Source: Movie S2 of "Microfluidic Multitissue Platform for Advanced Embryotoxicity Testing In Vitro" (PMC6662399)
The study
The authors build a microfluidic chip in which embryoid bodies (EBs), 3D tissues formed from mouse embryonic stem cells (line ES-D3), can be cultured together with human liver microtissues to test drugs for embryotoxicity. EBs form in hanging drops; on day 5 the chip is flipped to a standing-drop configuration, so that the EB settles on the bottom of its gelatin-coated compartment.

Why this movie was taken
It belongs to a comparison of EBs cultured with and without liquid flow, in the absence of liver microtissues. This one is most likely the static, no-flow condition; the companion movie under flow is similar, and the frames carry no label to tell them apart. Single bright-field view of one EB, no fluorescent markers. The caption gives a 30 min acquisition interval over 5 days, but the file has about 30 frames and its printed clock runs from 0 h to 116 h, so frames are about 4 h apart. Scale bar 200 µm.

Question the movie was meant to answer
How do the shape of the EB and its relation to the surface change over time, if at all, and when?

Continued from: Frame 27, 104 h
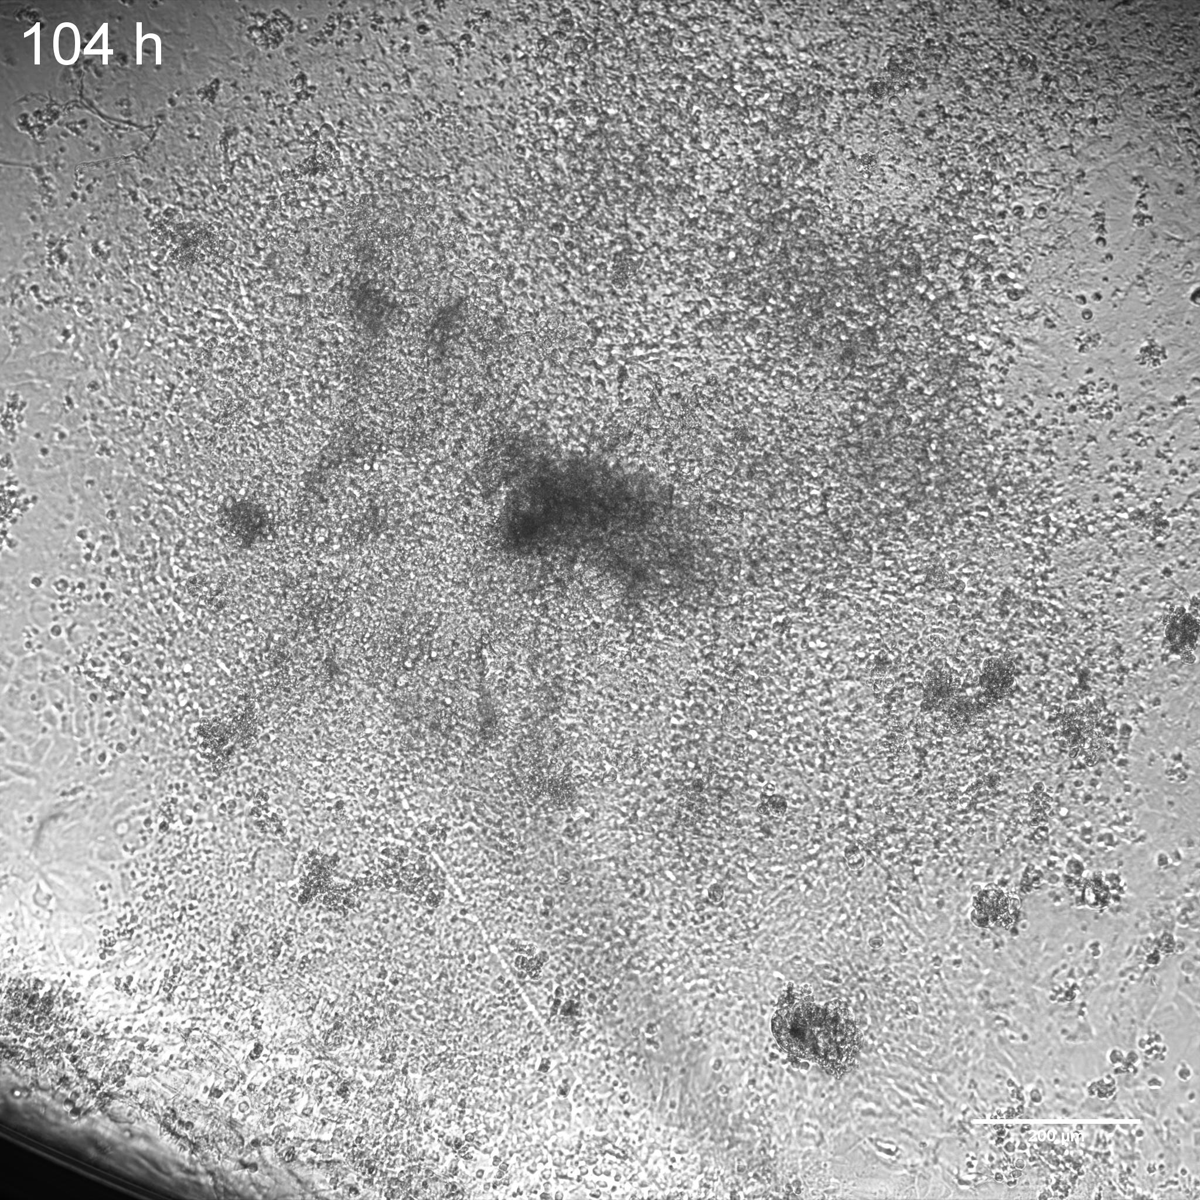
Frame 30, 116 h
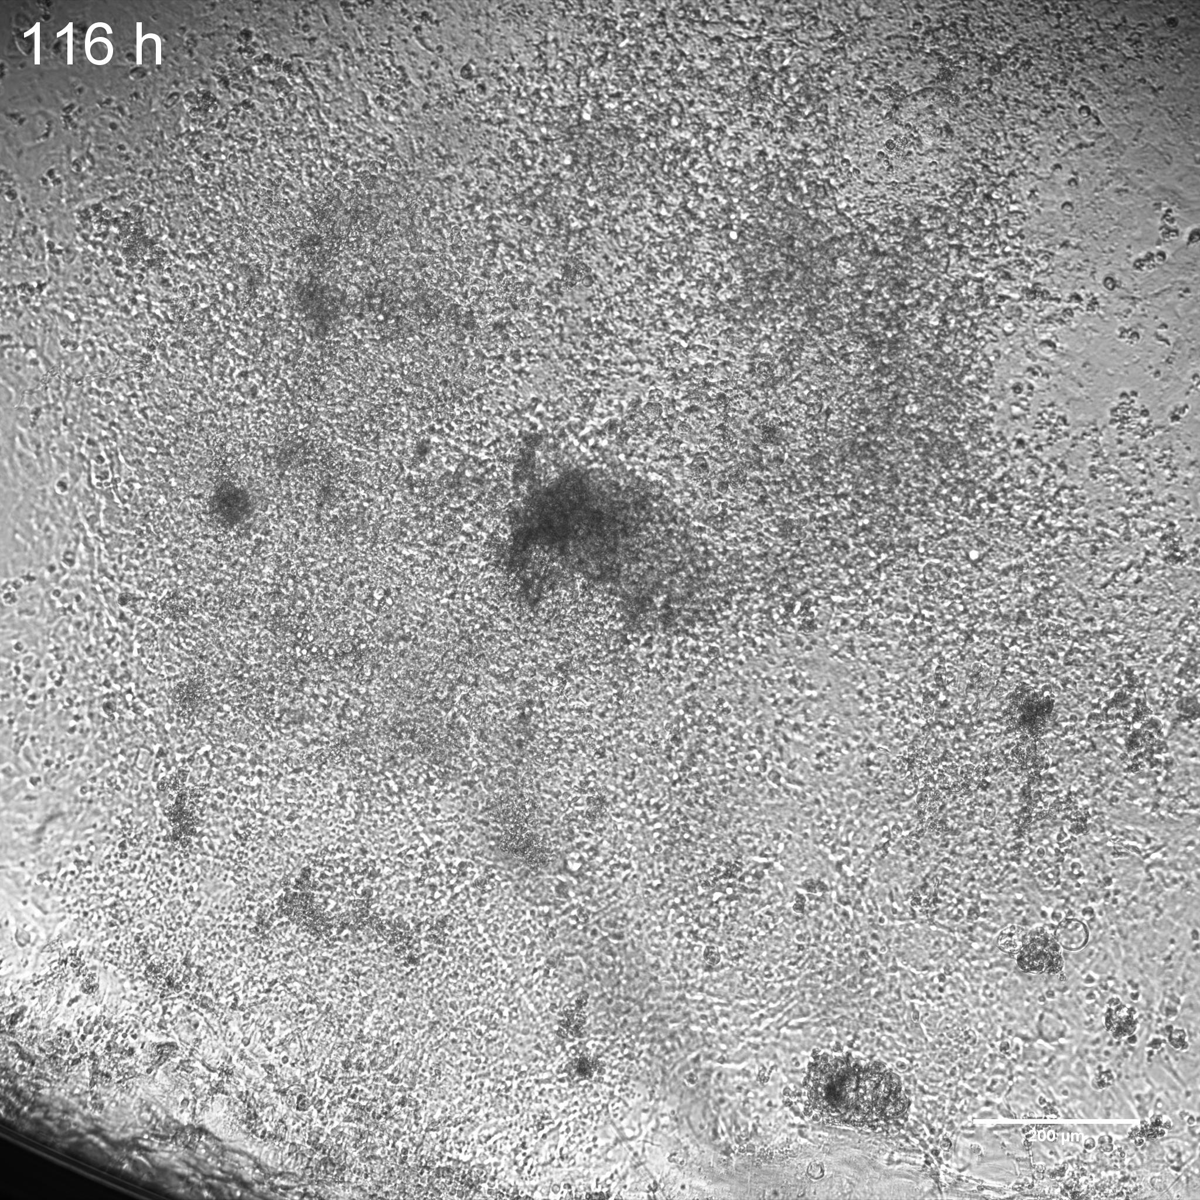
The outgrowth is still expanding radially while its middle keeps thinning. Clumps on several sides travel about 60–100 µm outward in 12 h, including the rim cluster (about 80 µm, with a smaller final step), while one compact clump moves only about 30 µm. Between core and rim cluster the granular layer becomes sparser and paler, so export probably outpaces replacement there.

The core stays anchored but turns ragged and notched. Its dark end, which I called persistent at 104 h, disperses, leaving the thickest tissue nearer its middle.

Cohesion still works locally: two neighbouring clumps merge by 108 h and condense by 112 h, trailing a strand of cells. Clear, thin-walled vesicles, up to about 40 µm, appear beside small clumps from 108 h. They could be fluid-filled epithelial cysts or large blebs from dying cells.

Overall, the sphere became an anchored, spreading tissue within 12 h, then flattened progressively without regaining its shape.

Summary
The embryoid body behaves as a contest between cell–cell cohesion and grip on gelatin. At 0 h cohesion wins: the tissue is a compact, sharp-edged body about 430 µm across. A loose collar appears by 4 h and a continuous cell sheet by 8 h. By 12 h the sheet is about 1,000 µm wide, its edge having advanced about 25 µm/h, probably by integrin-based crawling. The core has held its position since 4 h, consistent with firm anchorage.

Spreading slows to 11–15 µm/h by 28 h, with a dense core, granular ring and thin outer sheet. By 40 h cells cover most of the visible floor, yet tissue keeps drifting outward on all sides, slowest at 60–68 h (about 1–3 µm/h) and faster again after 88 h. The sheet's hold on the compartment wall is unstable at first: it pulls back at 48 and 56 h and re-covers the wall each time.

The core shrinks from about 350 µm at 28 h to an uneven triangle about 260 µm wide at 72 h, then a ragged remnant at 116 h. Cell export probably drives this thinning; proliferation and death are likely contributors that bright field cannot separate. Cohesion persists locally, keeping some clumps compact while the surrounding sheet spreads.

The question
The embryoid body changes shape completely, and its relation to the surface changes early: from a resting sphere (0 h), through a loose collar (4 h), to an anchored, spreading sheet by 8 h. Afterwards it flattens progressively (28, 68 and 116 h) and never regains a sphere.

The movie answers this clearly for one embryoid body, but only partly for timing and extent. Attachment starts within the first 8 h, which frames 4 h apart cannot pin down further. The sheet leaves the field on one side by 12–16 h, so final area is unknown, and thickness is inferred from darkness alone, which also depends on focus. In the companion recording, most likely the flow condition, the body stays a compact ball until about 40 h and spreads clearly only from about 44–48 h. With one embryoid body per movie, this difference cannot be assigned to flow without replicates.

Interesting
The outgrowth is layered: a thin sheet leads (28 h), flat elongated cells show ahead of the granular cells (72–76 h), and granular cells later cover much of them. The leaders could be parietal endoderm-like, since such cells migrate in embryoid-body outgrowth assays (PMC2773778), but other cell aggregates also spread behind a thin precursor film (PMC5691206), so layering alone does not show a lineage. I am confident of the layering, not the identity. Mosaic labelling with GATA4, SOX17 and laminin staining would test it.

The rim cluster stays compact for days while being carried outward. Its overall size holds near 80–85 µm from 44 to 88 h, then rises to about 100 µm (roughly 125 µm along its long axis) by 116 h. It could be a differentiating, residual pluripotent or partly dying aggregate; identity is open. OCT4, cardiac troponin T and cleaved caspase-3 staining, nuclear tracking and fast imaging for beating would distinguish these.

Clear, thin-walled vesicles appear beside small clumps from 108 h, and the companion recording also shows a clump of clear vesicles late on, so this may be a recurring feature of such outgrowths. They could be epithelial cysts or blebs from dying cells; I have low confidence in either. ZO-1 and AFP staining, with annexin V and a membrane-impermeant dye, would help decide.

